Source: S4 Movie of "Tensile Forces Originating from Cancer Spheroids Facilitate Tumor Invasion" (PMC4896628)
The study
The authors embed multicellular spheroids of CT26 mouse colon carcinoma cells, stably expressing cytoplasmic GFP, in a collagen I gel attached to the dish bottom, and study the mechanical interaction between spheroid and gel and how cells leave the spheroid.

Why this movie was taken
To check the authors' image-correlation method against bead tracking. Left: velocity map of the collagen computed from bright-field images (middle slice); arrows give direction of movement, colour gives speed (blue low, red high); the uniform dark blue area is a mask over the spheroid and cells, excluded from the measurement. Right: GFP cells (green) and tracks of 4 µm fluorescent beads embedded in the gel, made with Imaris software; red spheres are probably the bead positions. The meaning of the track colours is not stated. The clock runs from 0 to 72 hours over 25 frames, so about 3 h apart. No scale bar is shown.

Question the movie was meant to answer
How does the gel around the spheroid move over time, in direction and speed, and do the two methods agree?

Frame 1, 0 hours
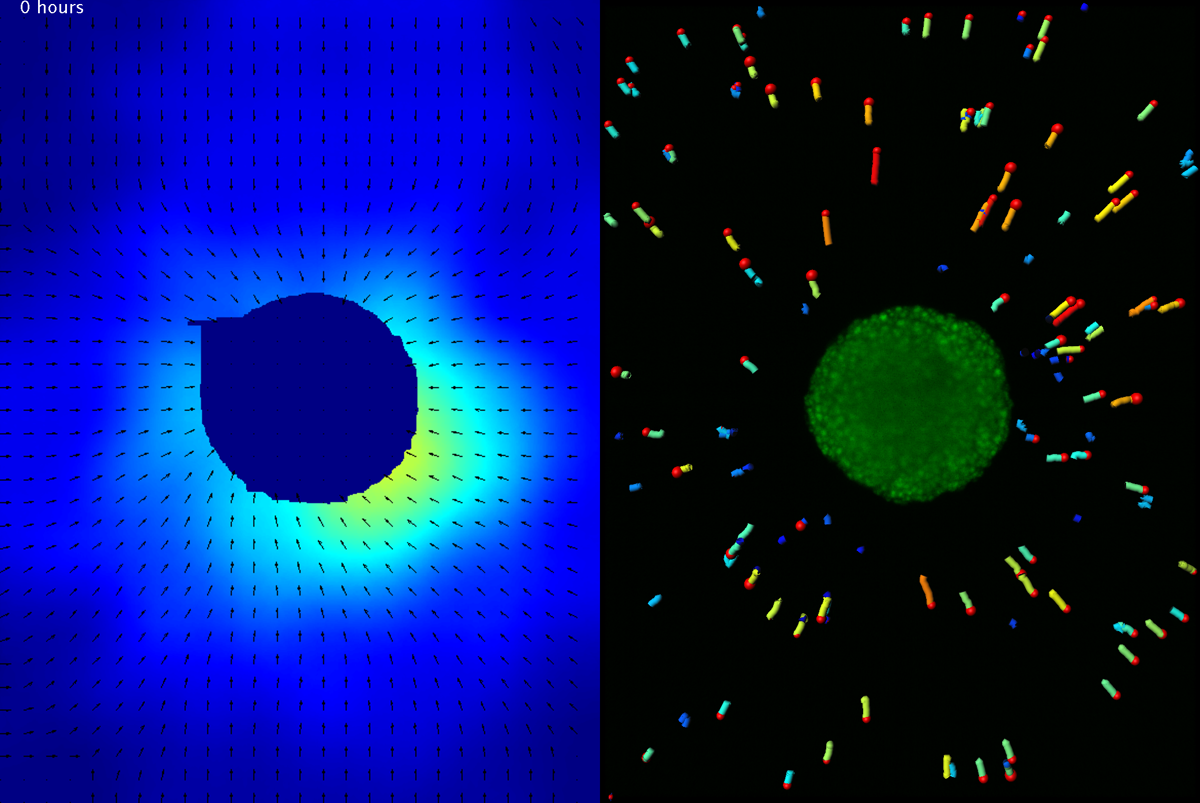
The tumour spheroid is already drawing the surrounding matrix toward itself. It is a compact ball of CT26 carcinoma cells embedded in collagen I, a fibrous gel held at the dish bottom. In other systems, cells grip collagen through integrins and pull with actomyosin, and the fibre network carries that force many cell diameters away. Such pulling can align and densify fibres, which may later guide cells leaving the mass. The experiment asks how this movement develops, with embedded beads as an independent check on the image-correlation map.

At 0 hours, the collagen moves inward from all sides, with arrows converging on the spheroid. That pattern fits a central pull better than bulk gel drift, and is opposite to the push expected from growth alone. Speed is highest beside the spheroid and falls with distance, but one flank is clearly faster, perhaps because adhesion or local gel stiffness is uneven. Most bead tracks are also radial; if the spheres mark current positions, the tracks extend inward along the coming path, agreeing with the map in direction.

The GFP cells form a smooth-edged, cohesive mass with no visible escapees, so traction precedes any visible invasion. The dimmer centre may reflect light loss in thick tissue, not fewer living cells.

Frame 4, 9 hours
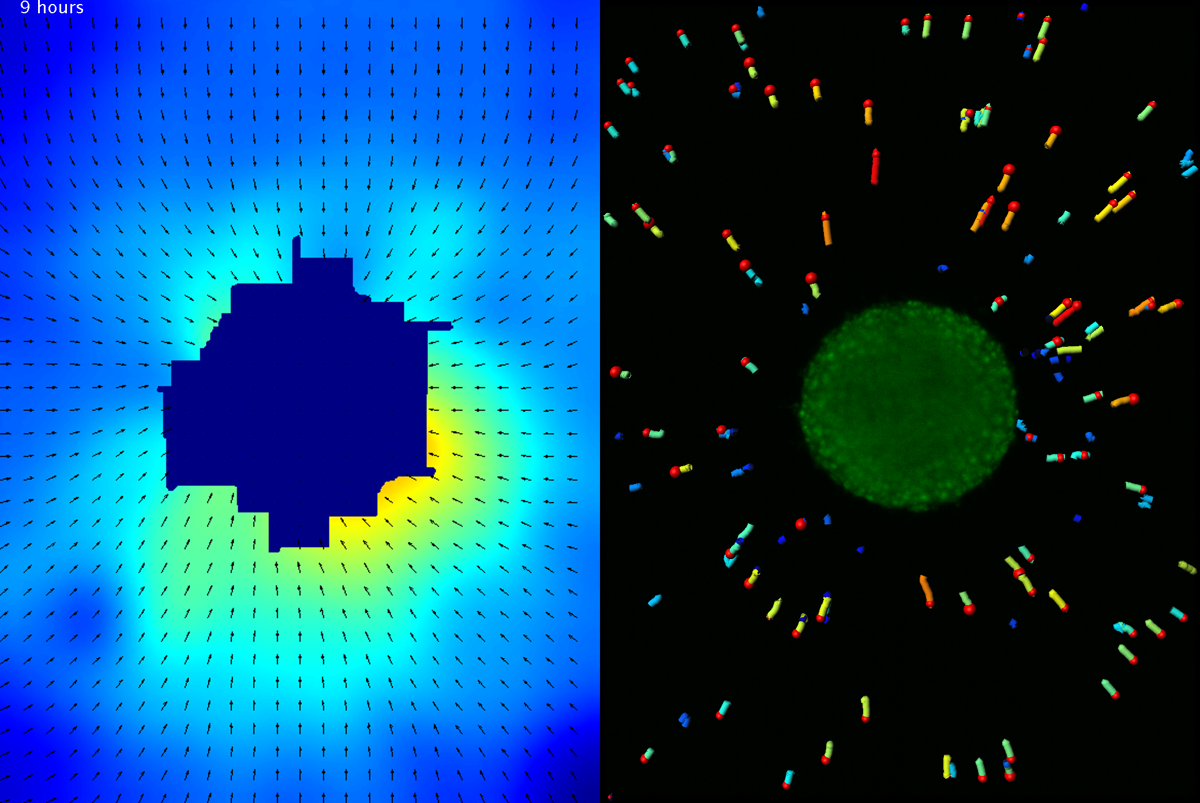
The spheroid is pulling harder, and its pull now reaches farther into the collagen. From 0 to 9 hours, gel speed rises steadily both beside the cells and far out, while the arrows keep converging on the mass. The originally fast flank stays fastest, but neighbouring sides catch up, so contraction is becoming more widespread without becoming even. Rim cells are probably building more adhesions and actomyosin tension; fibres that straighten under load could also carry the force farther.

Meanwhile the GFP mass widens slightly, by roughly 7–8% in diameter. Its edge therefore advances as the gel moves inward, so growth or outward spreading of rim cells is accompanied by traction that outweighs any push on the matrix. The GFP rim looks cohesive apart from faint fuzz at 9 hours, but bright-field frames of the same spheroid show a first separate cell at 6 hours and about ten at 9 hours. Escape has therefore begun, and dim single cells are probably missed in the GFP view.

Some bead spheres have shifted slightly inward along unchanged tracks, which supports reading the tracks as whole paths and agrees with the map's direction.

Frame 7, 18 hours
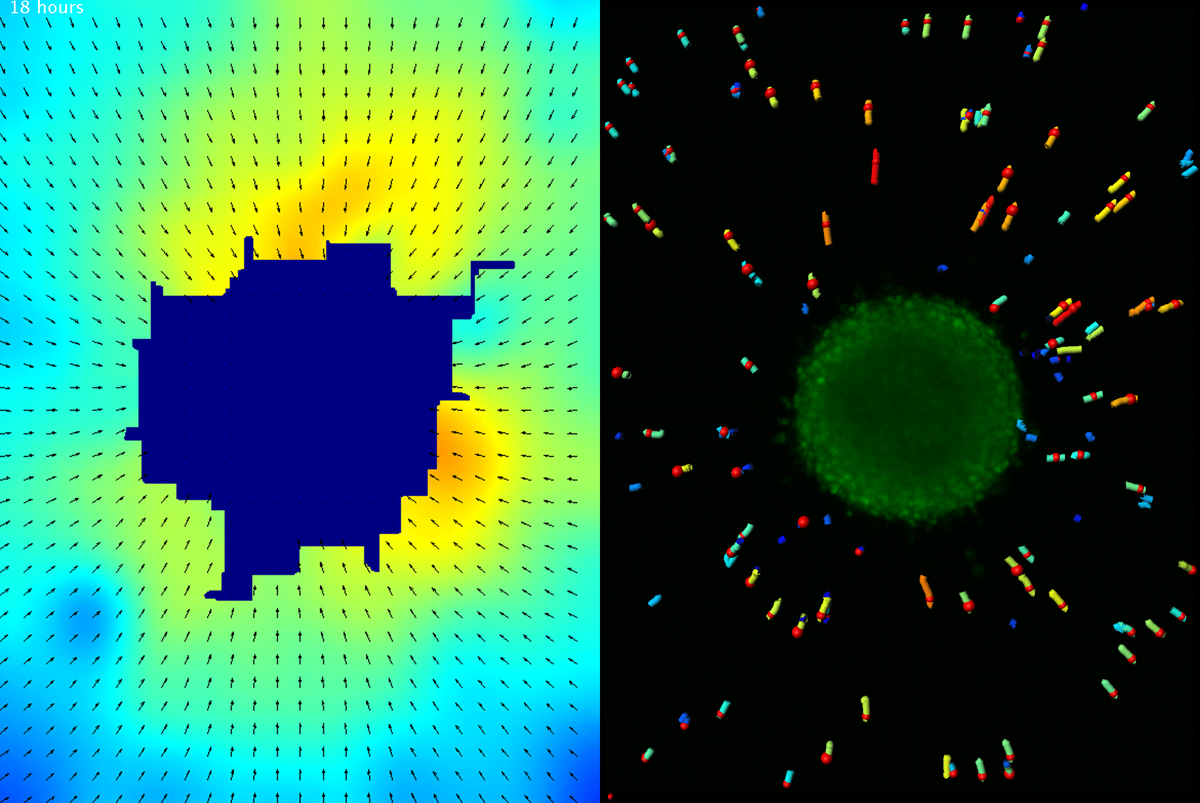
The spheroid now draws in the collagen much faster, while the escape of single cells spreads around its rim. Gel speed rises on nearly every side and out to the far field, with the zone beside the rim climbing mainly after 15 hours. A previously slower flank now rivals the original fast one in the map, so contraction has become more widespread, though slower pockets remain. Rim cells probably generate more actomyosin force, but fibre slippage or remodelling could also let the gel move faster under the same load.

The GFP mass widens by about 8–10%, while its rim becomes ragged and faint GFP spots appear just outside it from about 12–15 hours. Bright-field frames of the same spheroid show separate cells, some with long outward processes, all around the rim over the same hours, so these spots are probably escaping cells rather than debris. Many cells are thus leaving before inflow reaches its greatest speed, and they may add to the pull; whether the pulled fibres guide them is not visible. The bead panel, and probably the GFP image with it, is mirrored relative to the map, so escape cannot be matched to a fast flank by eye. The beads keep advancing inward, matching the map in direction.

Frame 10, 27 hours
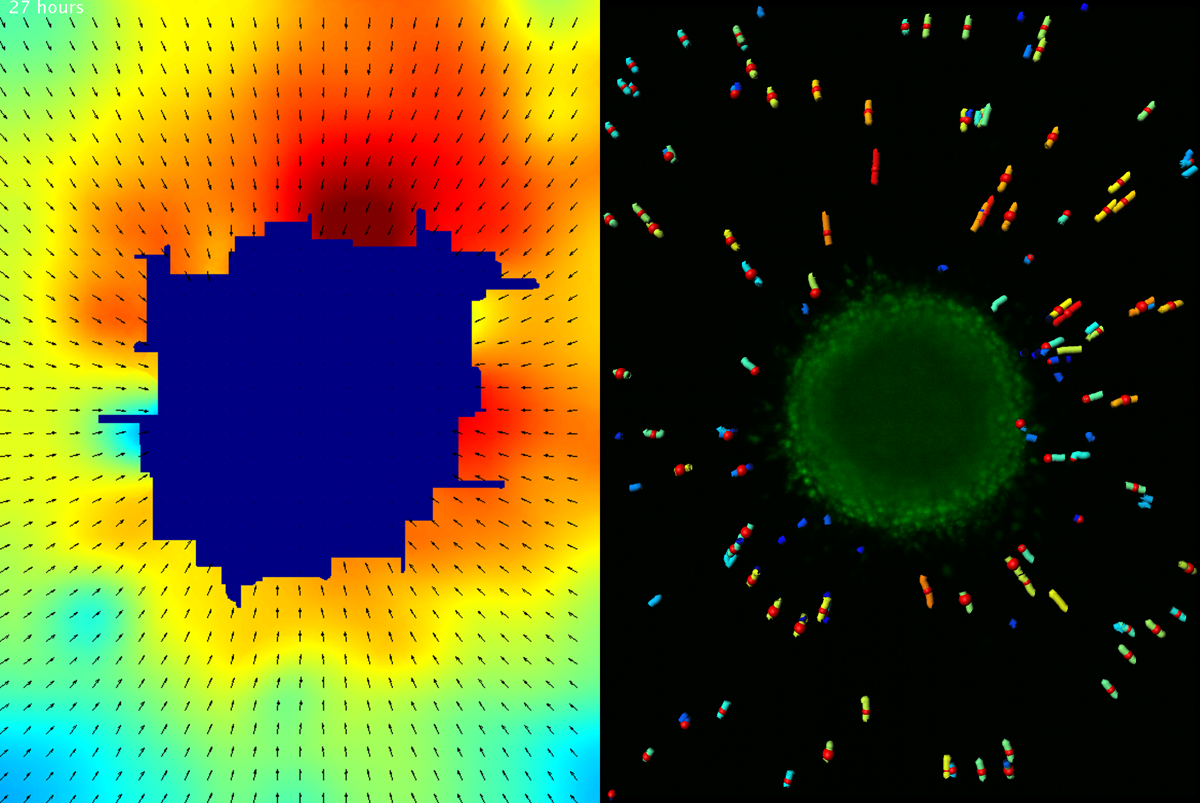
The spheroid's contraction strengthens sharply: collagen now flows inward faster on nearly every side, and arrows still converge on the cell mass. Most of the rise in the map comes by 24 hours; afterwards its fastest zone mainly broadens along one flank, while the most distant corners lag. Rim cells probably recruit more actomyosin and adhesions, and stretched, aligned fibres could carry that tension farther, but gel yielding under steady force would look similar.

The GFP mass widens by roughly 10%, and its fringe loosens further as more cells or fragments scatter around it. Fast inflow and outward escape therefore run together. A persistent distant slow pocket lies at a dark body that moves much less than the gel in bright-field frames of the same spheroid, so it need not mark softer collagen or weaker pulling.

Bead spheres continue inward, agreeing with the map in direction. Because the bead panel is mirrored relative to the map, its longer tracks cannot be compared side for side as displayed. Correctly oriented beads from the same experiment move fastest on the originally fast flank and an adjoining one, rather than on the map's newly dominant flank, so regional speed agrees less well now than earlier.

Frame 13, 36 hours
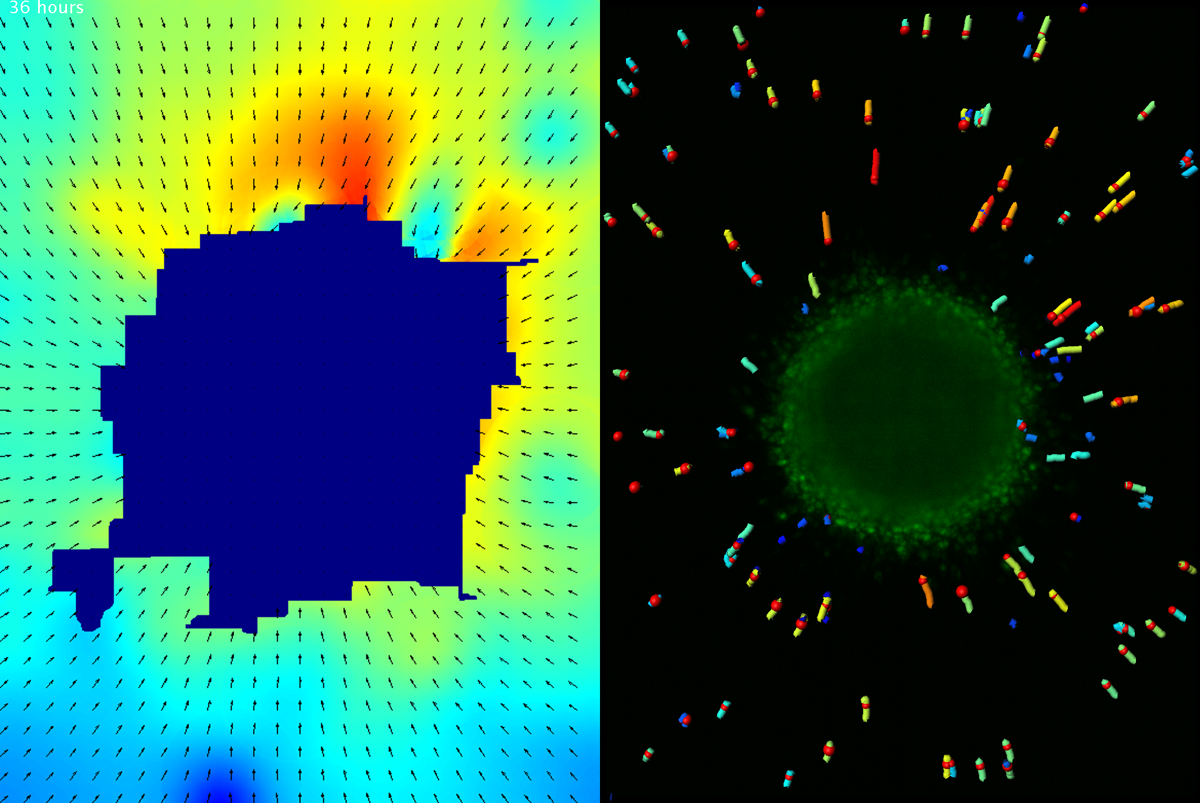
The spheroid still draws collagen inward, but the inflow has passed its peak. Gel speed stays near maximum until 30 hours, then falls on every side by 33 and further by 36, leaving a weaker fast zone on the map's dominant flank. Arrows still converge without reversing, so the gel shows no general recoil: tension may be held, or rearranged fibres may be unable to spring back. Collagen already compacted and stretched may resist further movement, or rim cells may pull less coherently as they separate. Speed alone cannot distinguish these, because it is not force.

Meanwhile the GFP mass widens by roughly 9–10% and its fringe becomes looser around most of the rim, so outward spreading continues as inflow slows. Three new slow pockets far from the mass lie where bright-field frames of the same spheroid show single cells that have already travelled deep into the gel. Those cells probably disturb the gel locally, or the correlation follows them instead of the fibres. Slow pockets beside the mask may have the same cause.

Remaining bead spheres continue inward, but some near the spheroid are no longer displayed, so the bead check is weaker close to the rim.

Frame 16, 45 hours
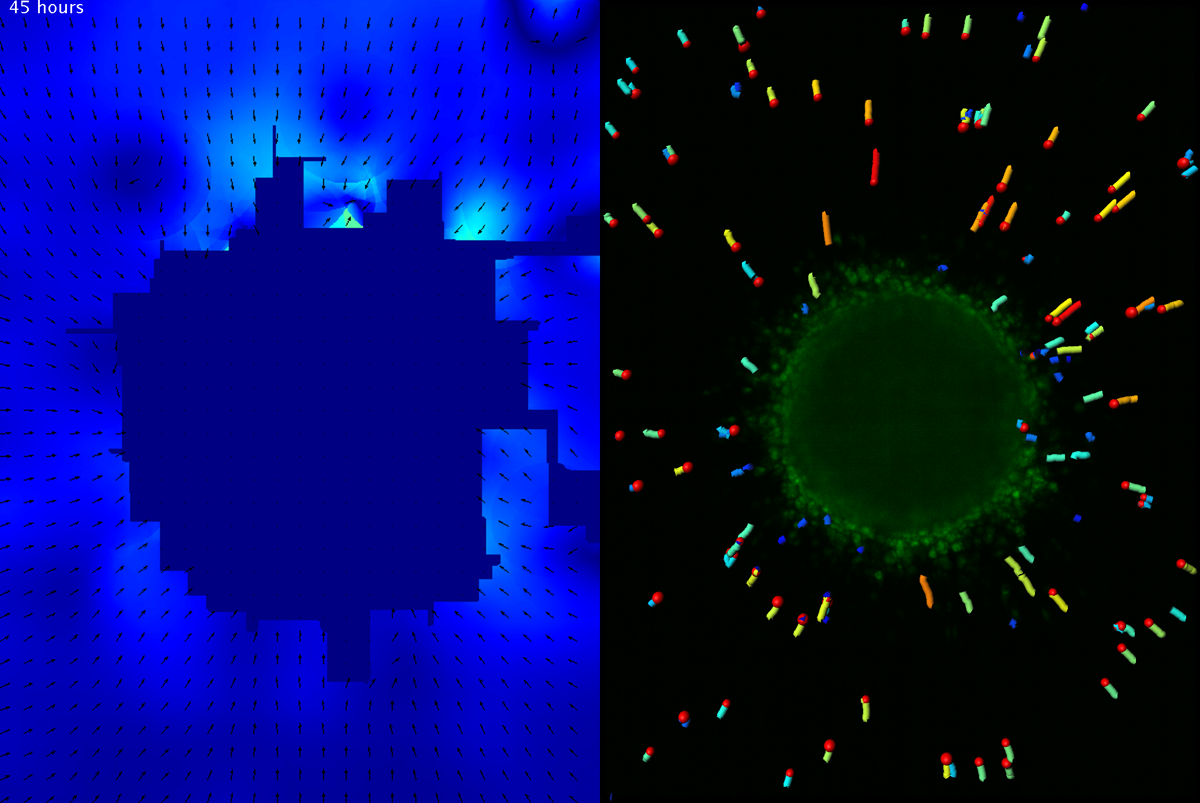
The spheroid has almost stopped drawing in collagen, while its cells keep spreading outward. Gel speed falls at every step from 36 to 45 hours and on all sides, leaving only weak inflow near the cell mass, mostly on the map's formerly dominant flank. Most arrows still converge, so the gel is approaching a standstill rather than recoiling. Stretched, compacted collagen held at the dish bottom may now balance the cells' pull, or separating rim cells may pull less coherently. In other work, collagen compacted between pulling cells stayed partly deformed after their force was removed (PMC5635002), so the absence of recoil does not show that tension remains.

The GFP mass widens by about 6%, and its fringe loosens as GFP spots scatter farther out, so dispersal does not require continued rapid inflow. The disordered arrows in a small pocket beside the mask may reflect local cell activity or poor correlation.

Many remaining bead spheres now sit near the inner ends of their tracks, supporting the slowdown, although lost tracking could also end a path.

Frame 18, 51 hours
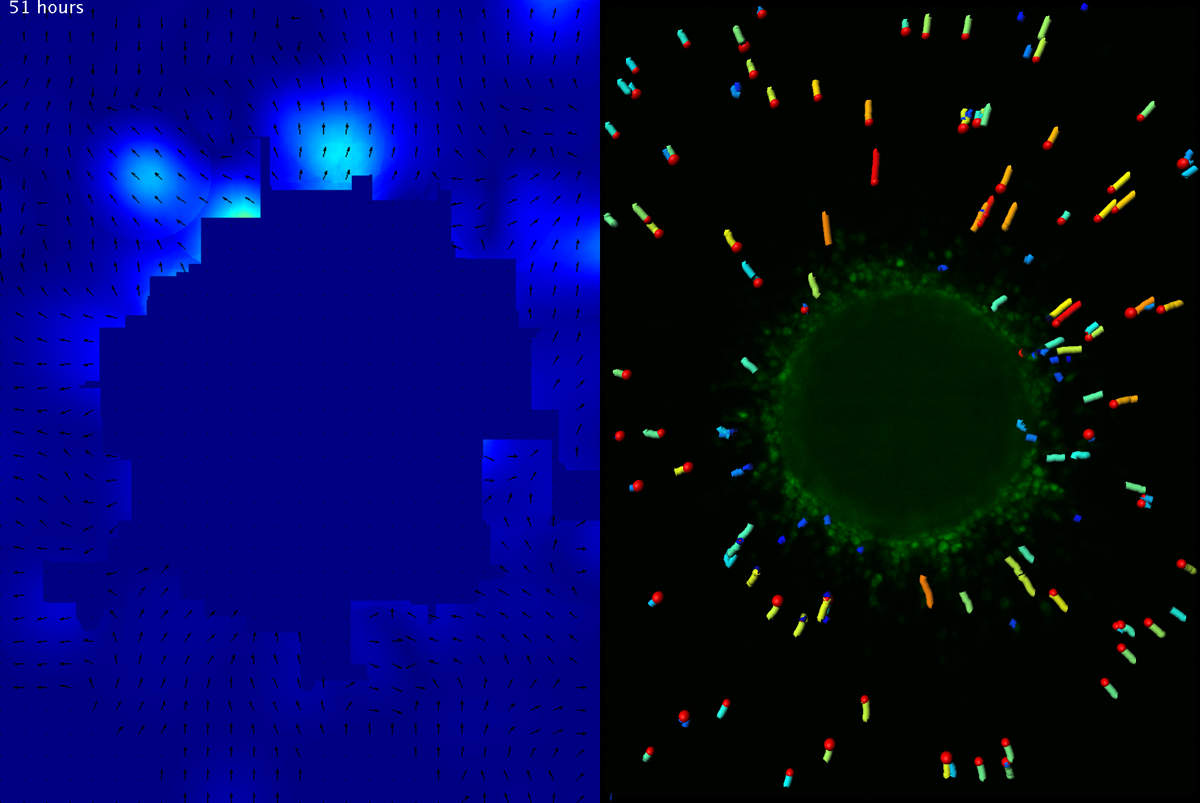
The spheroid's collective pull on the collagen has essentially run down, and local outward movement now stands out at its rim. From 45 to 51 hours inflow fades almost to zero, and the convergent pattern breaks up. Along the map's formerly dominant flank and an adjoining side, arrows now point away from the spheroid, while on the opposite flank much of the slow residual motion still points inward; slight bulk drift could contribute to that asymmetry.

The fastest outward pockets lie close to slow or disordered patches seen at 45 hours and persist through 48 hours, so they are unlikely to be single-frame noise. Bright-field frames of the same spheroid place one of them at an isolated cell ahead of the fringe, and raw beads nearby do not move outward consistently. The correlation there probably follows the cell, or the cell pushes only the gel it touches. Local fibre release is possible, but the nearly still surroundings argue against strong general recoil.

The GFP mass hardly widens, while its fringe scatters slightly farther. Distant bead spheres barely move, agreeing with the stalled gel.

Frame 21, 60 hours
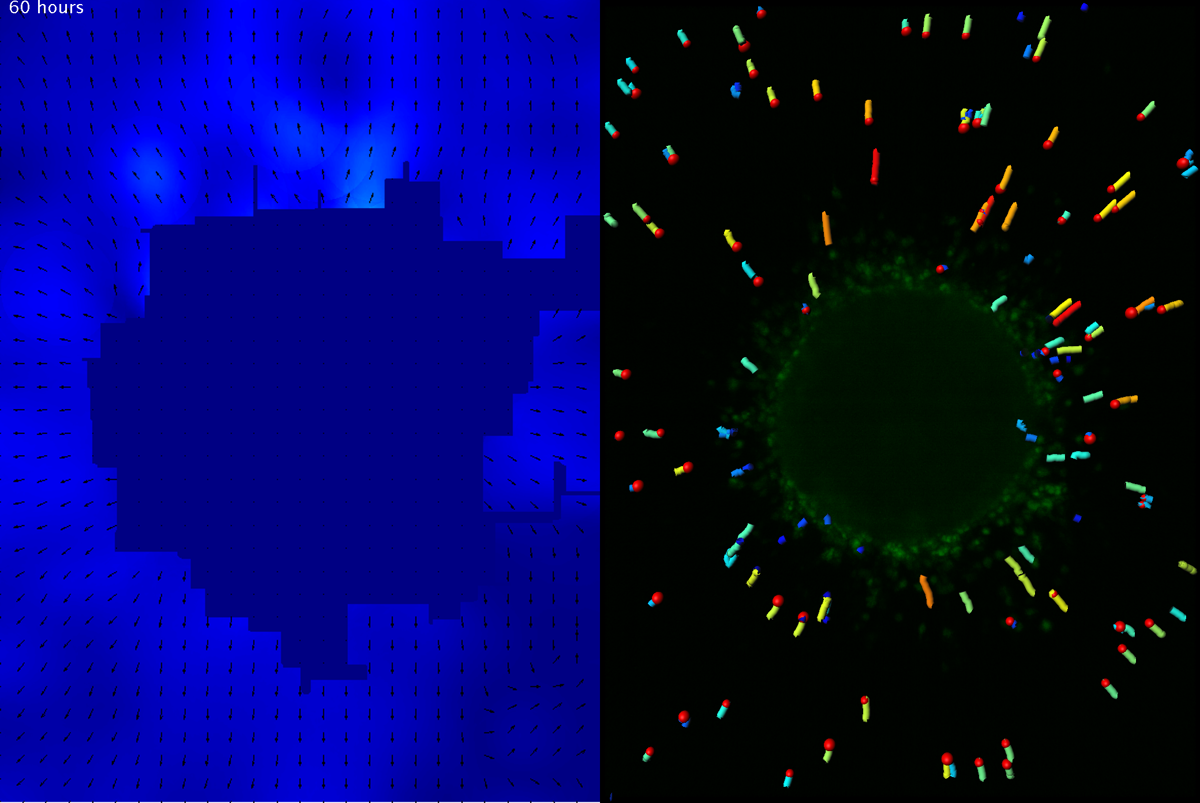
The collagen's inward flow has given way to a slow, general movement away from the spheroid. From 51 to 60 hours the local outward pockets fade, after one beside the rim peaks near 54 hours, while the gel around them speeds up slightly. Arrows now diverge on most sides, including much of the flank that was still moving inward, so bulk drift cannot explain the pattern; one distant corner remains slow and disordered.

Weak recoil is now plausible: rim cells probably pull less as they separate or weaken, letting stretched fibres relax. Growth or dispersing cells could also push the gel outward, because the mass still widens by about 5% once its fading signal is allowed for.

The GFP fringe stays scattered, and fringe and core dim by a similar fraction, perhaps through bleaching or declining cell health. The bead spheres confirm the reversal: about nine in ten of those followed end farther from the spheroid than they began, and on every side. By 57–60 hours they move at roughly one-sixth of the peak inward speed, so the gel is giving back its displacement far more slowly than it was drawn in.

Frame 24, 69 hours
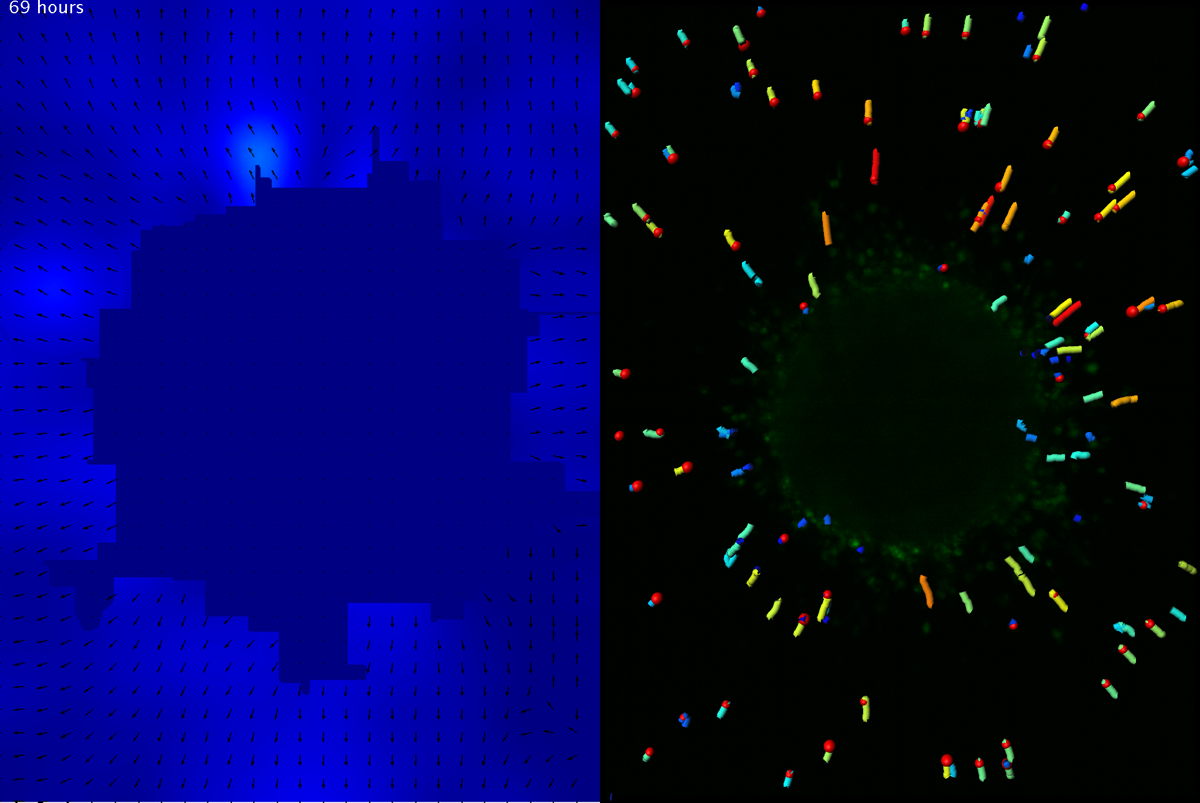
The collagen keeps moving slowly away from the spheroid, and this outward flow has become more uniform. From 60 to 69 hours the arrows diverge on nearly every side, and the formerly disordered distant corner becomes more ordered, so the reversal now involves most of the gel. Map speeds peak near 63 hours and then decline, but the bead spheres continue outward without slowing, and nearly all of those followed end farther from the spheroid. The relaxation is therefore confirmed by both methods, while its fading is not.

Stretched fibres relaxing as cell traction weakens fits this steady return. Bright-field frames of the same spheroid support weaker traction: by 69 hours many fringe cells are rounded or shrunken, and fewer carry long processes. Slow pushing by the mass, which still widens by about 3–4% in bright field, is not excluded.

Local activity persists on the map's formerly dominant flank: one outward pocket narrows and lasts beside the rim, while another farther round fades. Dispersing cells may push collagen there or disturb the correlation.

GFP dims further in rim and core, without showing whether cells are dying or the signal is bleaching.

